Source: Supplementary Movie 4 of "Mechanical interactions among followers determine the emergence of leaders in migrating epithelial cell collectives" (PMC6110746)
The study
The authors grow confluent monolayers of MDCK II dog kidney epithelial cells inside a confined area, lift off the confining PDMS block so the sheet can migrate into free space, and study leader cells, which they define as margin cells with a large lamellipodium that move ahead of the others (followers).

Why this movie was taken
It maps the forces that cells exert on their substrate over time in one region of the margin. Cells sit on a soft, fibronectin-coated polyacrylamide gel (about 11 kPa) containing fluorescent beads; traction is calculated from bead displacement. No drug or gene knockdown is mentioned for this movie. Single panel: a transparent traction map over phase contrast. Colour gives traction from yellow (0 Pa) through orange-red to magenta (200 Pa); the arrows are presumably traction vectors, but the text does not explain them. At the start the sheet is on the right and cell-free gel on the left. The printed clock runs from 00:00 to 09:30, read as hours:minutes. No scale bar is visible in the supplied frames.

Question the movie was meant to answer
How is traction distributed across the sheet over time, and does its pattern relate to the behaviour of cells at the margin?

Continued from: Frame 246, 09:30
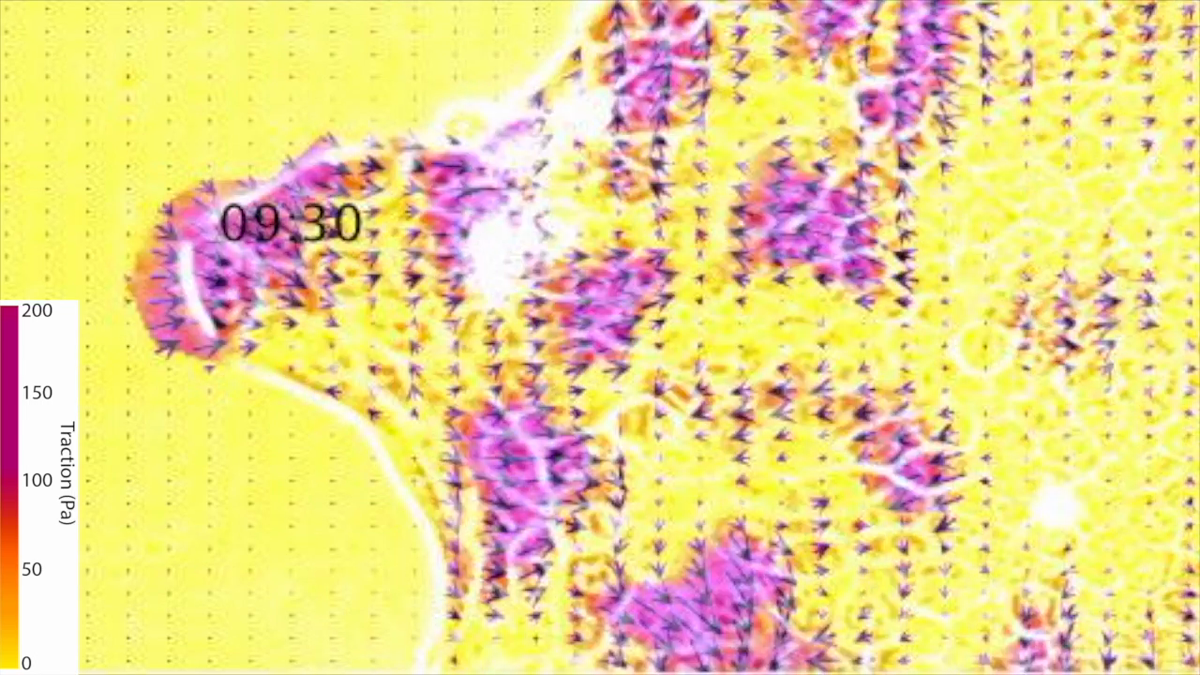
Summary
MDCK cells grip the gel through integrins, pull with actomyosin, and probably share load through cadherin junctions, so forces are balanced across many cells. At 00:00 traction is already uneven, with the strongest patches behind a fairly straight margin. By 02:20 one edge group pulls strongly, with a band of traction that by 02:40 nearly reaches a deep follower arc, yet the edge gains little ground. That pull weakens by 03:10, then returns at the edge. Between 03:30 and 03:40 one cell there pushes out a first broad lamellipodium, and by 04:20 a second extension makes it a clear leader. Neighbours join its rearward pull by 04:50, and by 06:30 a column of pulling followers trails it. The leader mostly advances by extending its lamellipodium and then bringing its body up, with spells of matched movement. From 07:30 the column splits into separate groups; by 09:10 strong pull near the tip has retreated into the leader, partly recovering along the upper flank by 09:30. The concave edge below advances at about half the leader's average rate or less.

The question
The movie answers this partly. It clearly shows that traction is not confined to the margin: patches several cells wide lie many rows deep and keep shifting (00:00, 04:50, 09:30). In epithelial sheets generally, traction is not restricted to front cells [PMC5664975]. Strong pull at the future leader's site, extending into followers, precedes its lamellipodium (02:20–02:40, then 03:40). Two companion movies support a link. The stress map of the same cells shows stress building in followers behind the future leader by 03:00–03:50, then concentrating in the leader by 04:50. A region that forms no leader has strong traction over only a few percent of the sheet from 01:20 to 05:00, against about 14–26% here from 01:20 to 03:40. The relation is loose, however: strong pull at 02:20 brought little advance, other strong patches had no leader in front of them, and the leader kept moving as nearby follower traction fell (09:10). The order fits followers helping to select leaders, but one unperturbed leader cannot show that they do.

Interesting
First, the leader covers about equal distances in 04:50–06:30 and 06:30–08:10, although its follower column breaks up. Leader protrusion and grip may set its speed. Confidence is moderate, from one leader; local myosin inhibition in followers alone would test it.

Second, deep follower groups pull toward the margin from about 07:40, opposing the rear block nearer the leader (08:10, 08:30, 09:30). A tug-of-war should raise tension between them, but the companion stress map shows low stress there, with only a small rise around 08:40. Confidence is moderate for the opposition and low for any built-up tension; laser cuts between the groups would test it.

Third, the leader's outer rim may become less loaded with time. Strong traction reaches almost to the lamellipodium's edge at 05:20–06:00, but after 07:10 the stress map outlines a lamellipodium extending farther, by up to about two-thirds of the spacing between traction vectors. Adhesion loading may lag protrusion, or the ageing leader may pull less at its rim. Confidence is low, since this gap is below the map's vector spacing and the two maps may outline cells differently; faster imaging of paxillin and actin with traction would test it.

